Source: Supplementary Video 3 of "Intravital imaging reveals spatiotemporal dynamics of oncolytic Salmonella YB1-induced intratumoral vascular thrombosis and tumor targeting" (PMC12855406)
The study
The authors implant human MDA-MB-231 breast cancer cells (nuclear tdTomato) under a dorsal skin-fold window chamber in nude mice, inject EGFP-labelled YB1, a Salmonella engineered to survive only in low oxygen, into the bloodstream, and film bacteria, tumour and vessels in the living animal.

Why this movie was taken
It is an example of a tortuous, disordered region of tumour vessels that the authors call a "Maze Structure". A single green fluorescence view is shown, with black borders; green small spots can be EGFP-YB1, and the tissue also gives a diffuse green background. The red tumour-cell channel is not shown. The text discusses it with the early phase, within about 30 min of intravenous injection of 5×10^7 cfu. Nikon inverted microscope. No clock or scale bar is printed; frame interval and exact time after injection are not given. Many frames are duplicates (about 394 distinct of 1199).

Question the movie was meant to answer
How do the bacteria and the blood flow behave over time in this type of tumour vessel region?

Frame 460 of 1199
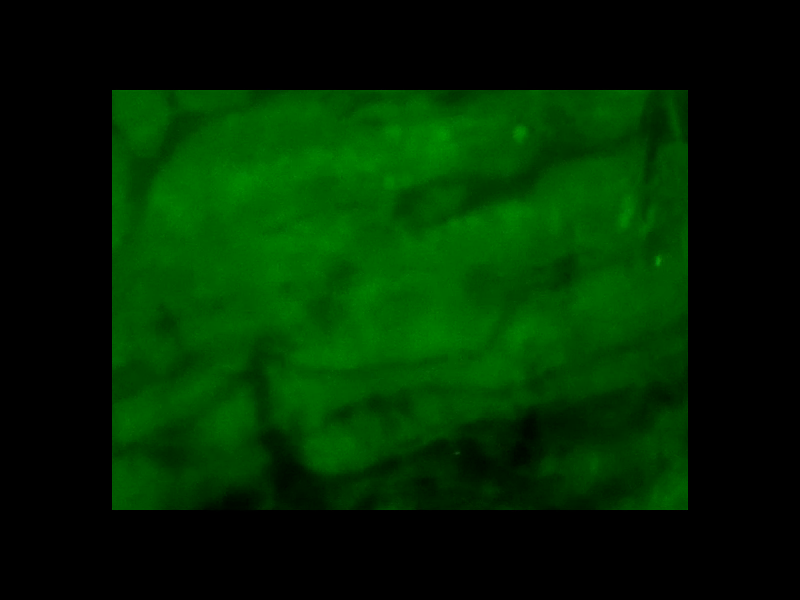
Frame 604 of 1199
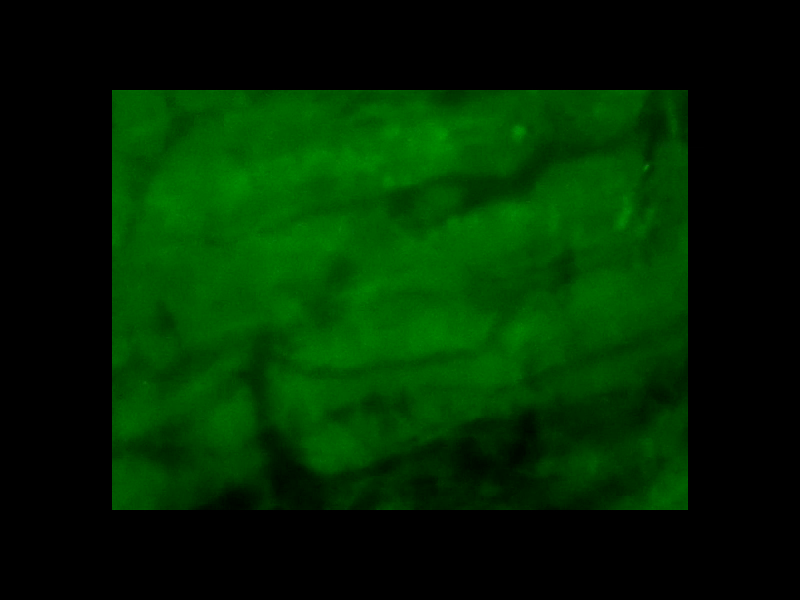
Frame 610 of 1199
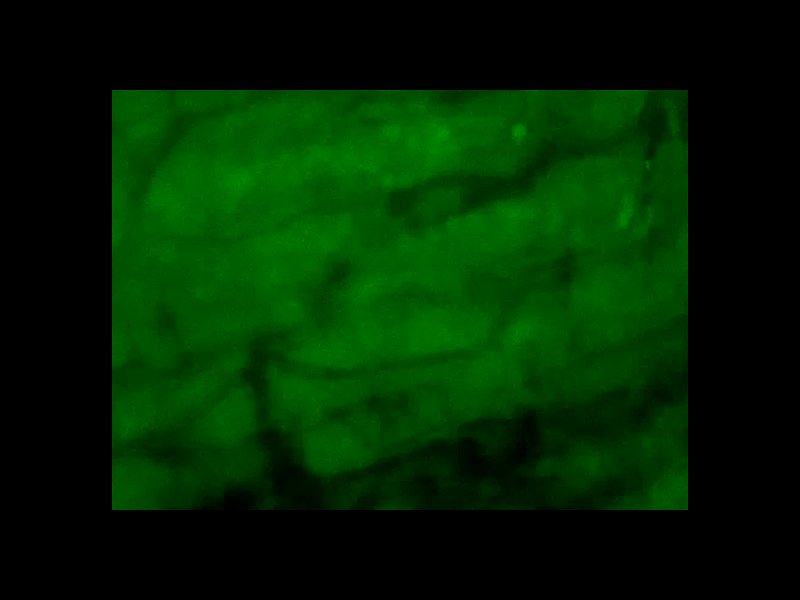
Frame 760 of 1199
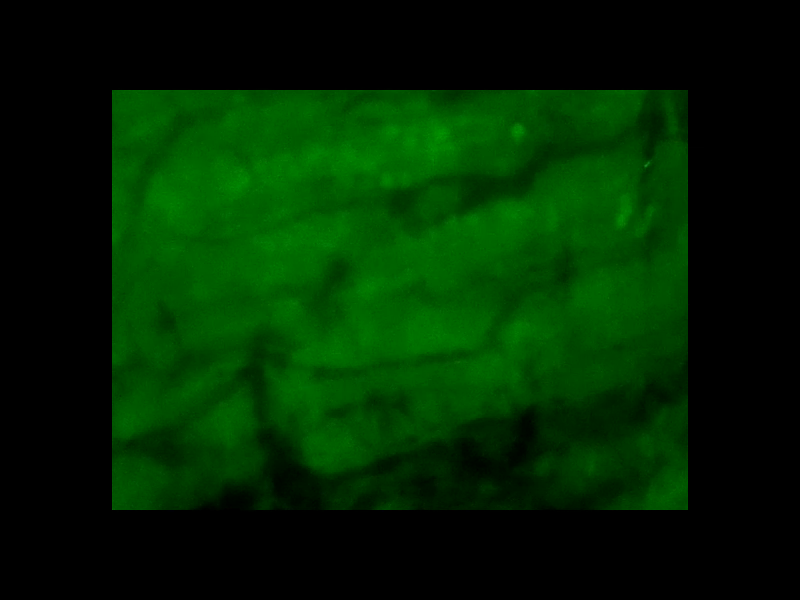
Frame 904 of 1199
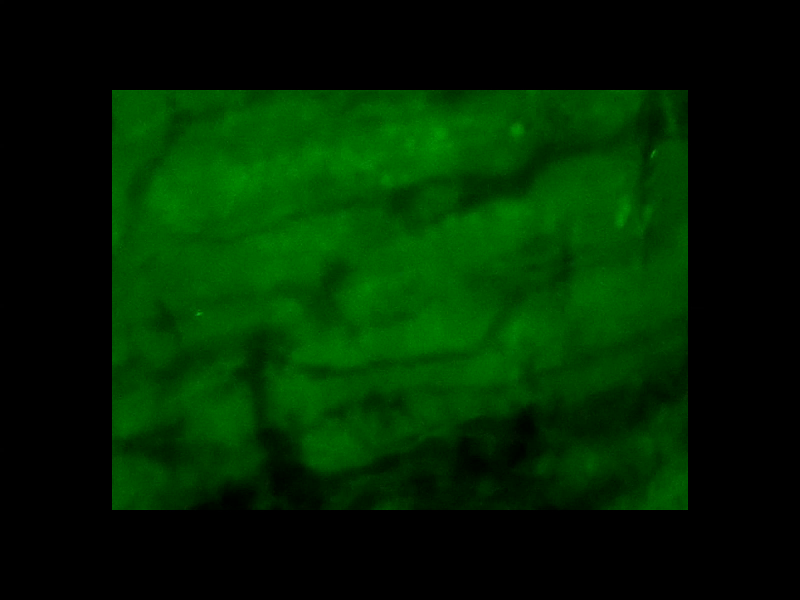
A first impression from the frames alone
One rod moves back and forth in steps, enters a vessel, then settles, with no matching red-cell movement. Seen: the rod moves to and fro near the vessel tip from 437 to 535, passes the tip at about 539-545, takes short steps up and down the vessel until about 777, and then holds one place through 904. It was followed through most steps except across the break at 607. Red cells beside it show no visible shift in step. Inference: candidates are oscillating plasma flow too weak to shift the packed red cells visibly, a tether to the wall with repeated release, crawling while attached to a patrolling leukocyte, or the bacterium's own motility. The late change to staying put could be firmer adhesion, uptake or loss of local flow. Arrest reached in stages is more informative than simple trapping.

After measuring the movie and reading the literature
One bacterium shuttles, pauses, then stays put
In one film, a single glowing Salmonella (1 of 1 followed through the whole sequence) darts back and forth around a small branch point in tumour vessels, moves up a neighbouring vessel in hops with pauses, and then stays put to the end of the shot; why it moves and why it stops was not tested.

No test in these files can show why the rod moves: there is no non-motile strain, bead or flow tracer. What follows is one rod in one movie; the full sequence appeared in 0 of 5 other movies.

The track itself is real. From frame 441 to 537 the rod shuttles irregularly, with 13 reversals among 30 larger vertical steps, six returns to the same lower limit and two side trips to the right. The path is T- or Y-shaped, so it is probably a branched capillary. At about 539 it enters the dark right-hand vessel, slips back once, and then alternates hops with holds. After about 777 it moves at most 1.3 px per interval until 905. Identity across the black frame at 607 rests on position alone. Tissue steps are at most 0.76 px and unrelated to the rod's steps.

Two parts of the first reading must shrink. First, 'settles' means only that it did not move again before the shot ended, because an equally tight hold at 693-745 was released. Second, absence of red-cell movement is a weak negative. The rod's vessel flickers like tissue and less than two flowing vessels, but a dark region in or beside the path of a steadily moving spot is just as quiet.

The best reading, about 55%, is swimming in nearly still blood with reversible stops. Another spot in a different vessel reverses 0 times in 16 large steps while this rod reverses 13 times in 28 by the same rule; this speaks against a field-wide pulse, not against local flow. Local slow or reversing flow with sticking stays at about 30%. A turn-and-hold also appears in the normal-vessel movie, which counts against anything special to maze vessels.

The paper already asserts repeated impacts by active swimming, and Figure 5B arrows a spot matching this rod at 44, 61 and 90 s. No track or dwell analysis was found in the passages read. Stop-and-go Salmonella on cultured cells and Borrelia moving back and forth and adhering in mouse vessels are close precedents. What remains is a measured single example of a known kind of behaviour. Filming a non-motile strain or beads with a flow tracer would decide the cause.

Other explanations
1. Slow or reversing local plasma flow at a junction plus intermittent sticking (about 30%). For: common in poorly perfused capillaries; the red-cell test would miss it in dark vessels. Against: no clear rhythm and different arms entered. Not excluded.
2. Riding on or tethered to a leukocyte (about 7%). Against: early jumps are about a rod length within 2 file frames, abrupt for crawling. Possible for the late stage; no leukocyte label.
3. Tether with repeated release (about 5%). Against: excursions of tens of pixels into different arms; possible for late dwells.
4. Several bacteria taking turns, or tissue or stage motion (about 3%). Against: one spot in 216 of 231 frames, tissue steps at most 0.76 px. A swap during the break at 607 is not wholly excluded.
The last hold could be adhesion, uptake, wedging or loss of flow; the movie does not separate them.

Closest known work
PMC12855406 (source, opened): a spot matching this rod is arrowed in Fig. 5B and active swimming with repeated impact is asserted; no track or dwell analysis found.
PMC3406100 (opened, passages; nearest outside paper): S. Typhimurium near-surface swimming at about 30 um/s, transient stops preferentially at obstacles, then docking. Same stop-and-go pattern; cultured cells and glass, not a tumour vessel.
PMC2408724 (opened, passages): Borrelia in living mouse skin vessels moving back and forth in capillaries, tethering, dragging, stationary adhesion. Same kind of sequence in vivo; other bacterium, no tumour.
PMC5085218 (opened, passages): Salmonella motAB and cheY mutants colonise mouse breast tumours less well, with conflicting studies cited; no vessel imaging in the passages read.
Forbes et al., ref 24: known only through the source; search did not find it.
Left as new: one measured track with dwell sites and a reversible hold in a tumour vessel.

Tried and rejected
Tissue drift or breathing: rejected. Alternating bacteria: not needed. Rhythmic driving: no clear rhythm (28% of power, autocorrelation rebound 0.14), though slow irregular flow is not excluded. Red-cell flicker: insensitive in dark vessels, downgraded; the first version gave an infinite ratio and was redone. Automated repeats: not specific. By-eye checks of Videos 1, 4, 5 and 2, 6: no full repeat. A static-spot control window was poor and unused. Rod width in the last hold was unreliable beside the vessel edge. Duplicates could not be removed because recompression alters nearly every kept frame.

